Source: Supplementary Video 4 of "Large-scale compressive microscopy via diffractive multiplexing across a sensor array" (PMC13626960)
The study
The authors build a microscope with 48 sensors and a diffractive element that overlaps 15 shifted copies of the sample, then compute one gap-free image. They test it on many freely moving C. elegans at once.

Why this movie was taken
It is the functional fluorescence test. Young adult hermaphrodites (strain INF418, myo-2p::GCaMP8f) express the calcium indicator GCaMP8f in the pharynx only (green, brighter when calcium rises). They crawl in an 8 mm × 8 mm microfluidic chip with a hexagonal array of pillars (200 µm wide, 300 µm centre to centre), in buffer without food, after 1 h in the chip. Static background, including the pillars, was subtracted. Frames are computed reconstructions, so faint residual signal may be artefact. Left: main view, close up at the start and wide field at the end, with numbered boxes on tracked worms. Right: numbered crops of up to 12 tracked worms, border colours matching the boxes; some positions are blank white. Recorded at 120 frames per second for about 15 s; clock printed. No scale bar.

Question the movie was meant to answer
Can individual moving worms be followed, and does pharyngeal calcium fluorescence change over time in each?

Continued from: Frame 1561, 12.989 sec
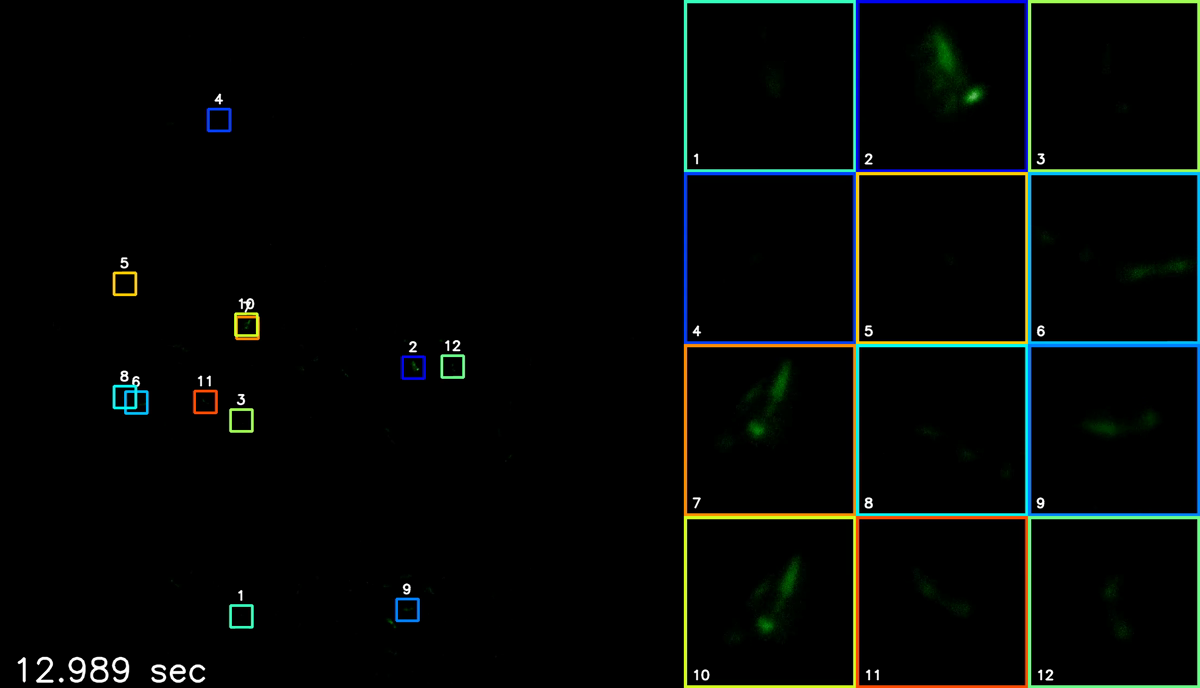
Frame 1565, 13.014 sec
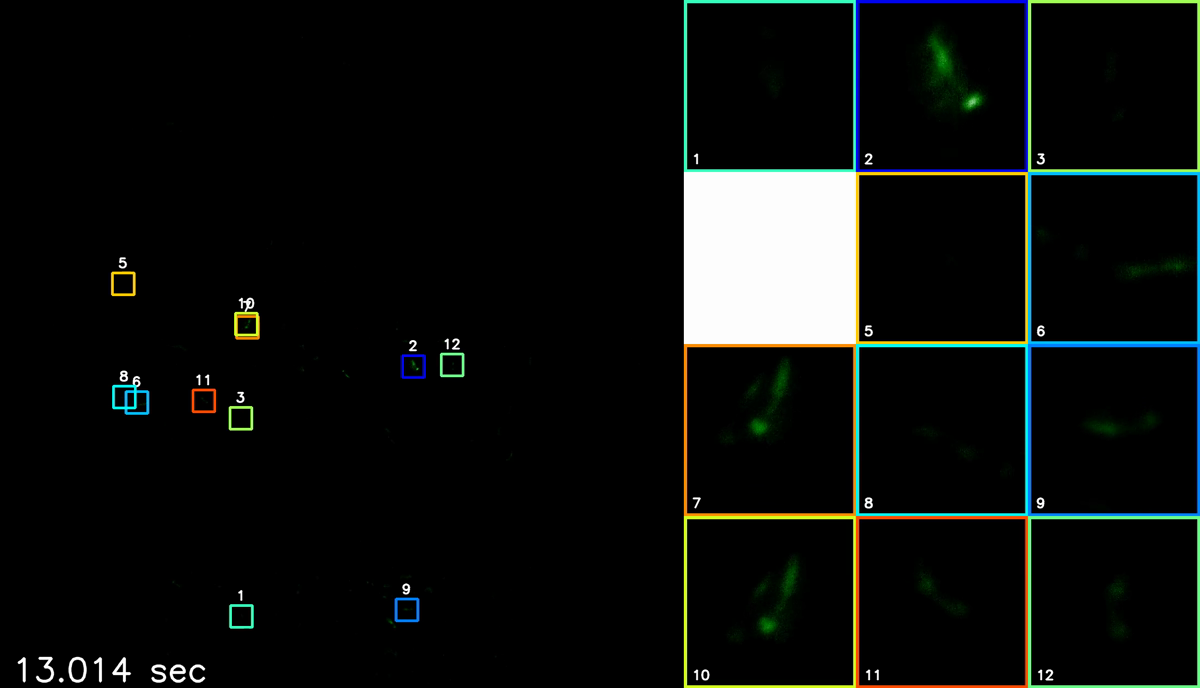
The pharynges stay in nearly the same calcium-signal state across these 25 ms, with no new excitation beginning. Worm 2's corpus and terminal bulb brighten slightly further, so its pump is near its crest, and the pharynx shared by tracks 7 and 10 is also near the top of a transient. The rest remain low.

Worm 4's track ends here, after its pharynx had become almost undetectable. Because the pharynx is the only labelled organ, a worm with low calcium or out of focus can drop below what the tracker follows. The blank view therefore means missing data, not proven pharyngeal rest, and the tracked set may under-represent quiet animals.

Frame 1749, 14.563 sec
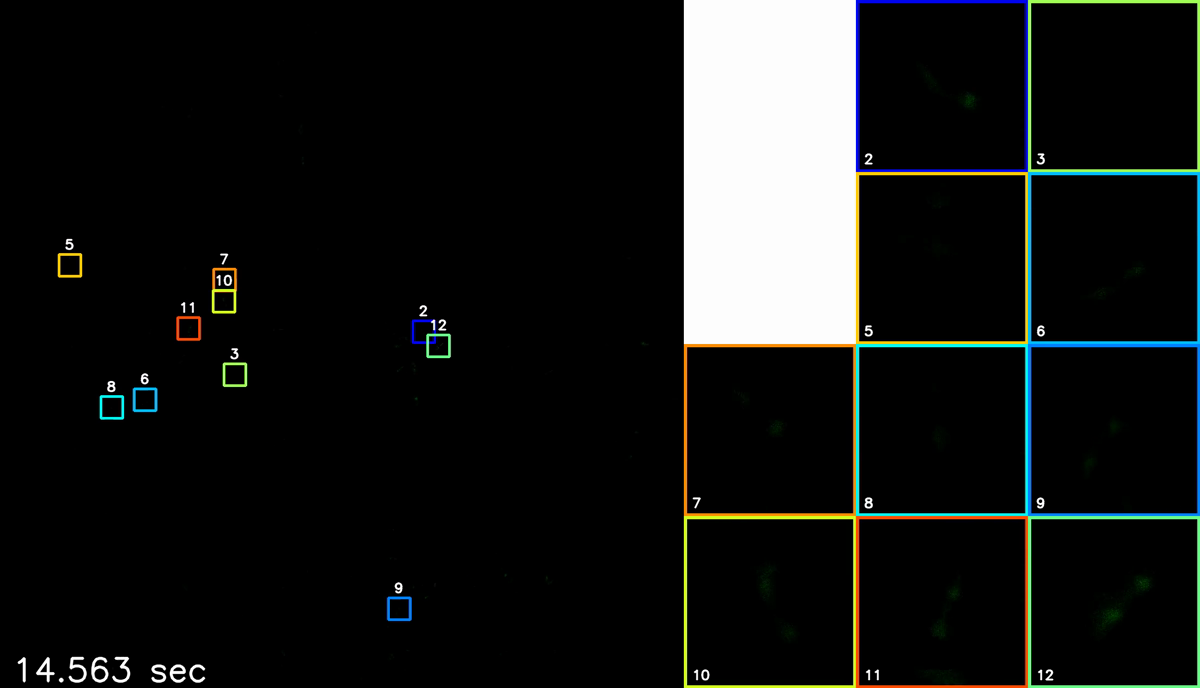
Pumping is now rare, with only about five clear pumps among some ten tracked animals in 1.5 s, and the pharynges end this interval in a low-signal state. Worm 2 pumps again at about 13.25 s, a quarter of a second after its last crest and with a dip between, so this is a pair of pumps rather than one long contraction. It is nearly dark by 13.5 s, just as worm 12 enters its view. Added light cannot explain that fall, so calcium has probably cleared from the muscle, although focus could contribute.

Worm 6 fires a pair at 13.4 and 13.6 s with little change in orientation, then fades over the next 0.5 s. Tracks 7 and 10 show one pump at about 13.95 s, which comes from a single pharynx lying in both views. Worm 9, well away from the other tracked worms, pumps once at about 14.05 s. After that no pharynx fires for the last 0.4 s. Worm 11's broad glow at 13.8 s looks defocused, so it is not counted as an excitation.

Tracks 7 and 10 then separate onto distinct faint pharynges, confirming two neighbouring animals. Worm 1's track ends after prolonged faintness, meaning missing data rather than proven rest.

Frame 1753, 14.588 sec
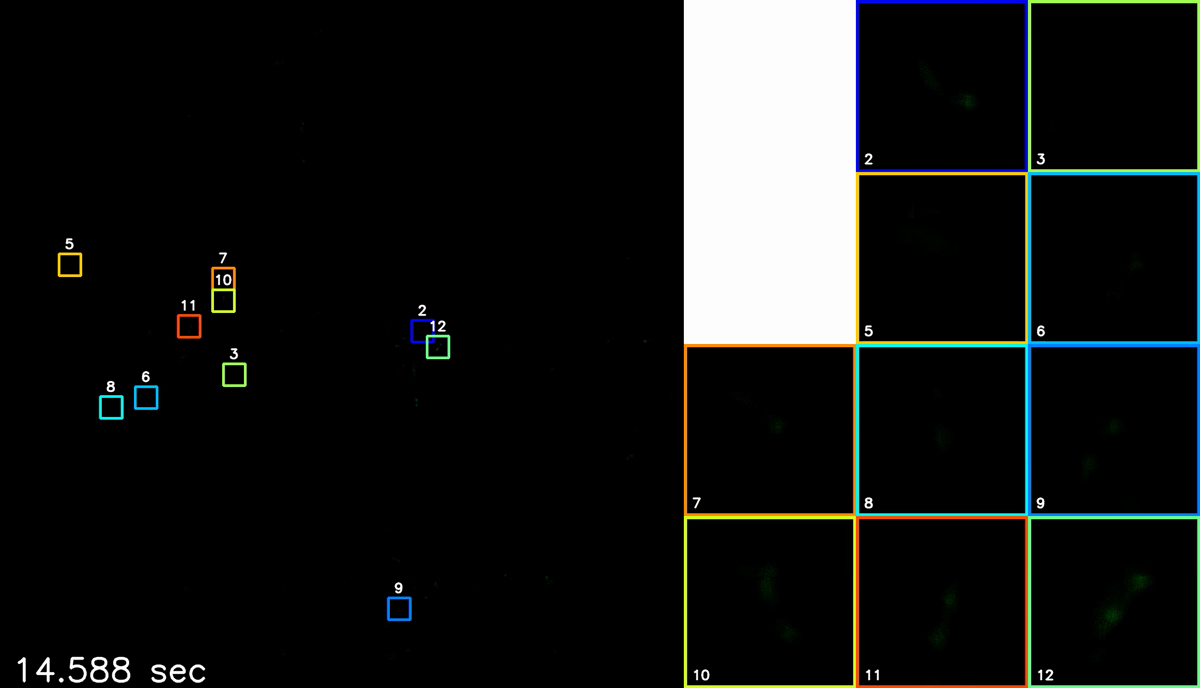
The pharynges stay mostly in a low calcium-signal state over these 25 ms, and none shows a clear new excitation or a clear decay. Worm 12 remains the brightest, with both ends of its pharynx visible. Although its track lies beside worm 2's, each view holds its own separate pharynx, so worm 2's light is unlikely to explain that signal. It could be modest calcium elevation or simply better focus and more indicator.

Worms 2, 9, 10 and 11 still show faint corpus and terminal bulb, probably resting GCaMP8f fluorescence, although weak calcium elevation is possible. Worms 6 and 7 weaken slightly and worm 3 stays undetectable, but changes this small could be head movement or reconstruction noise. The steadiness over a few frames shows that the larger flares seen earlier exceed short-term flicker, but 25 ms is too brief to tell whether any animal has paused pumping.

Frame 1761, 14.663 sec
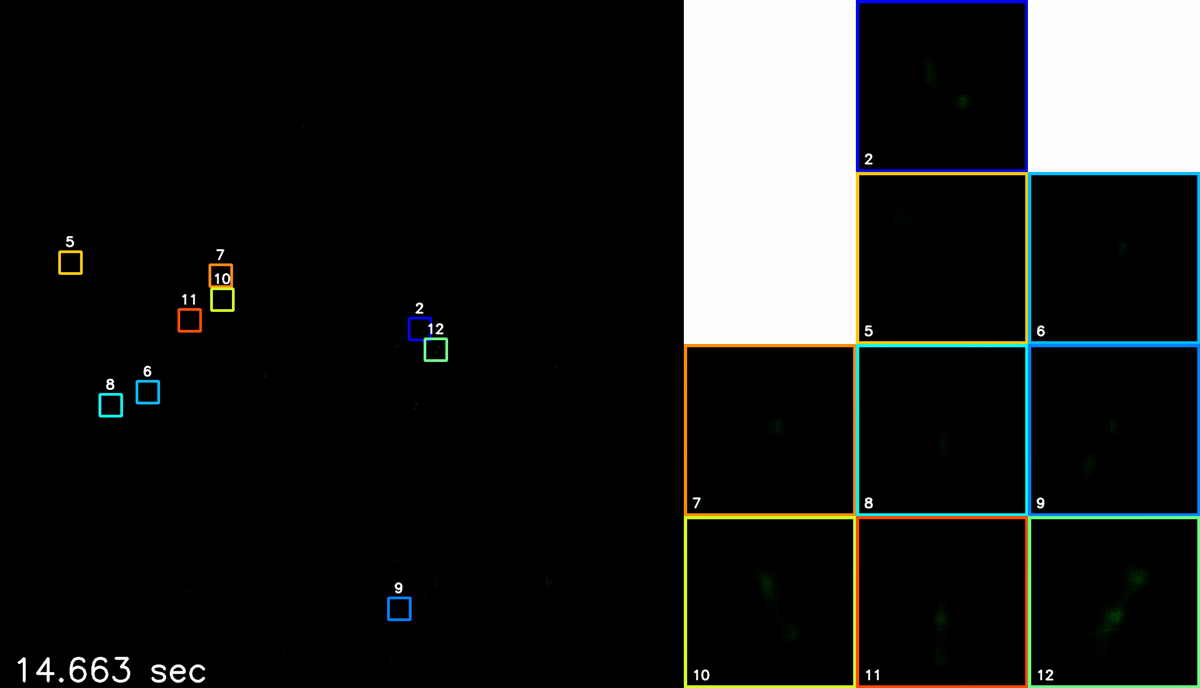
The pharynges remain mostly in a low calcium-signal state over these 75 ms, while the animals keep moving. The heads of worms 2 and 11 turn slightly, with corpus and terminal bulb changing angle but showing no coherent brightening. Worm 12 is still the brightest, with little change at either end of its pharynx. Locomotion and pumping use separate muscles, and the pharynx has its own small nervous system, so a worm can bend while its pharynx is quiet.

At a fed rate of about four pumps a second, nine tracked worms would start roughly three pumps in this time; at the sparse rate these animals had reached in the preceding second and a half, well under one would be expected. Seeing no clear onset fits slow pumping without food, but only weakly, because several pharynges are too faint to judge.

Worm 3's track ends after its pharynx had been undetectable. As with worms 1 and 4, low calcium, defocus or tracking loss could explain this, so it is not proof of rest.

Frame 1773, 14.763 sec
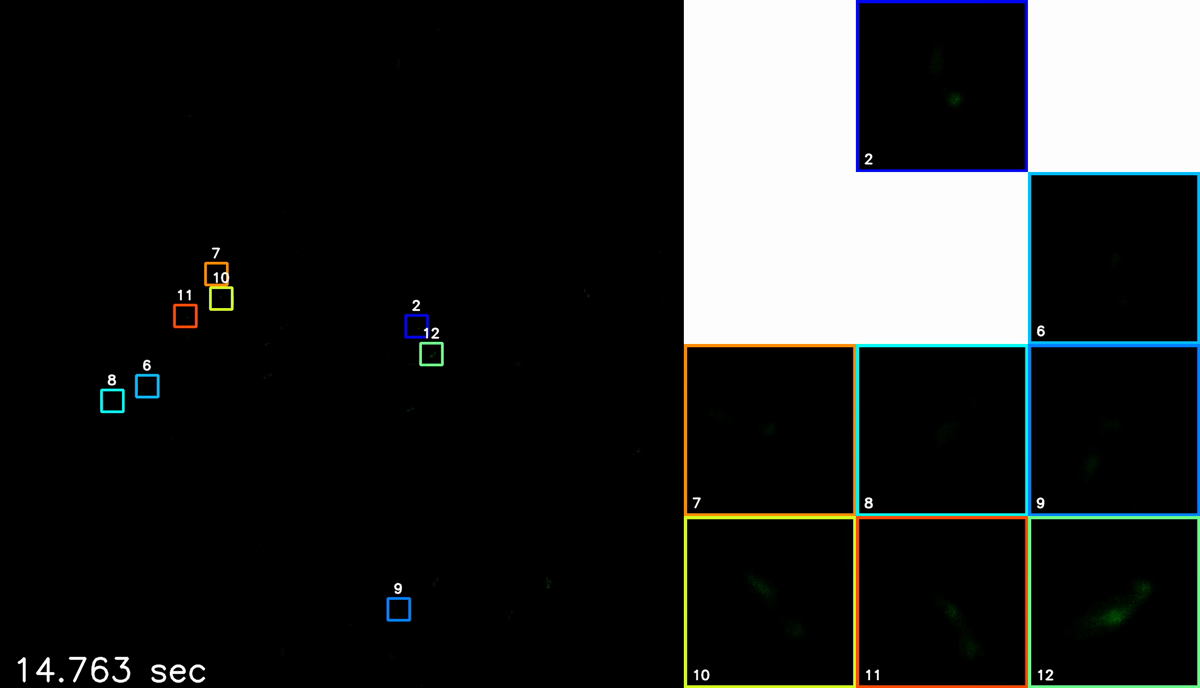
Most pharynges stay in a low calcium-signal state over these 100 ms, and none shows a whole-organ flare like those seen earlier, though the heads keep bending. Worm 12's pharynx swings to a new angle and its corpus now stands out as a tapering streak, brighter than the compact end that is probably the terminal bulb. Electrically coupled muscle would normally raise calcium in both regions almost together, so a corpus that strengthens slightly while the bulb weakens is better explained by tilt or focus than by a pump. Worm 11's two ends become more even as its head turns, and worm 2's bulb holds while its corpus fades, which are equally ambiguous.

Worm 5's track ends. Its pharynx had shown no pump for over two seconds and was barely detectable shortly before, so it had probably dropped below what the tracker can follow.

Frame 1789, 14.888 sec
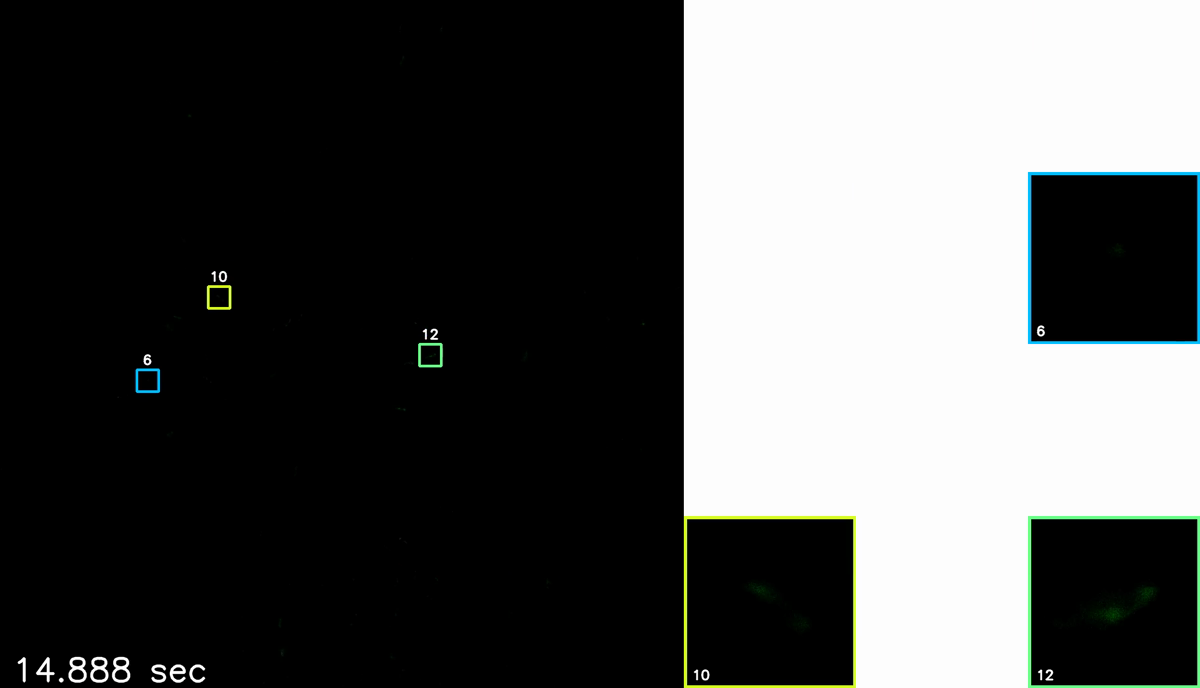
The pharynges remain in a low calcium-signal state, and none shows a clear excitation over these 125 ms. Worm 11's head swings through roughly 50 degrees in 100 ms, fast enough for a swimming-like bend in buffer, yet its corpus and terminal bulb stay similarly faint. In this animal, then, body-wall muscle moves the head without a visible calcium rise in the pharynx. Worm 12's pharynx dims modestly at both ends while holding nearly the same angle, returning to about the level it held before its brief brightening. This could be calcium clearing from the muscle, although a small change in focus would look the same.

Worms 2, 7, 8, 9 and 11 all leave the tracked set at the same step, including worm 2, whose bulb was still distinct, whereas nearly dark worm 6 is kept. Such a shared loss probably reflects tracks ending near the close of the recording rather than five pharynges falling quiet at once.

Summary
The *C. elegans* pharynx is a feeding pump: action potentials admit calcium, radial muscle contracts and the lumen opens. GCaMP8f shows the corpus, isthmus and terminal bulb while the rest of the worm stays dark. Each tracked pharynx flashes in discrete transients of about 0.2 s, with a rise of some 0.15 s and a half-decay of about 0.1 s, that fit single pumps. All are quiet for the first 0.2 s and then start one by one between 0.3 and 0.95 s. Pumping is most frequent from about 2 to 5.6 s, a little over two pumps per worm per second; worm 4 runs a train near four per second (2.35-3.9 s). Many worms pump in pairs about 0.2 s apart, notably worms 5 and 8, and worm 11 between 5.7 and 7.2 s. Pauses then lengthen: the rate falls to about one per second near 10 s and about 0.3 by 13-14.5 s, with no clear pump after 14.1 s. Late track losses cluster near the recording's end and do not show that pumping stopped.

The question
Yes for most animals. Up to twelve pharynges were tracked at once, and pumps can be counted and timed in most. Timing between worms was no more coincident than expected by chance, so each pharynx follows its own pacing. Transients recur at many head orientations (worm 11, 5.7-6.6 s) and start with the head nearly still (worm 7, 7.5 s), so tilt and focus cannot be their main cause. In worm 3 at 10.3 s the bulb stays bright about 40 ms longer than the corpus. In other work GCaMP8f peak counts matched pumping counted by eye (PMC11457936). Limits remain: without a calcium-independent reference, resting brightness and amplitude are not calibrated; overlapping pharynges spoil worm 10 at times and worms 7 and 10 from 11.5 to 14 s. Worms 4 and 6 cross near 8.9 s but stay distinguishable. Silence is convincing only where the pharynx stays visible, as in worm 11 after 10.4 s, and not in near-dark worms 1, 4 and 5 late on.

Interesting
First, the pump rate rises from a quiet start and then falls about sevenfold. In other work short-wavelength light stops pumping quickly, then evokes a transient burst (PMC8331187), so excitation light might shape this course; chance bursting or recent handling could also. Confidence is low, since when the light came on is unknown. Some pharynges also dim, but worm 2's late pumps are as bright as its early ones, so fading alone does not explain the drop. Vary light dose, and test *lite-1; gur-3* mutants.

Second, pumps come in pairs or short bursts separated by pauses. Time spent in intervals longer than 0.6 s rises from about half to over 80% after 7.5 s. In other work unfed worms are dominated by such long pauses (PMC5296638), so these animals may be sliding from a burst state into the unfed state. Confidence is moderate for the pattern, low for the cause. Record for minutes, with and without food or serotonin, and compare *eat-2* mutants.

Third, tracks 3, 5, 7 and 8 travelled far in a similar direction between 5.6 and 11.2 s, while track 9 barely moved. Pillars may speed locomotion, or local flow may carry worms. Displacement is fairly secure, since the view's scale was steady by then; its cause is not. Track bodies alongside inert beads, and repeat with immobilized worms.

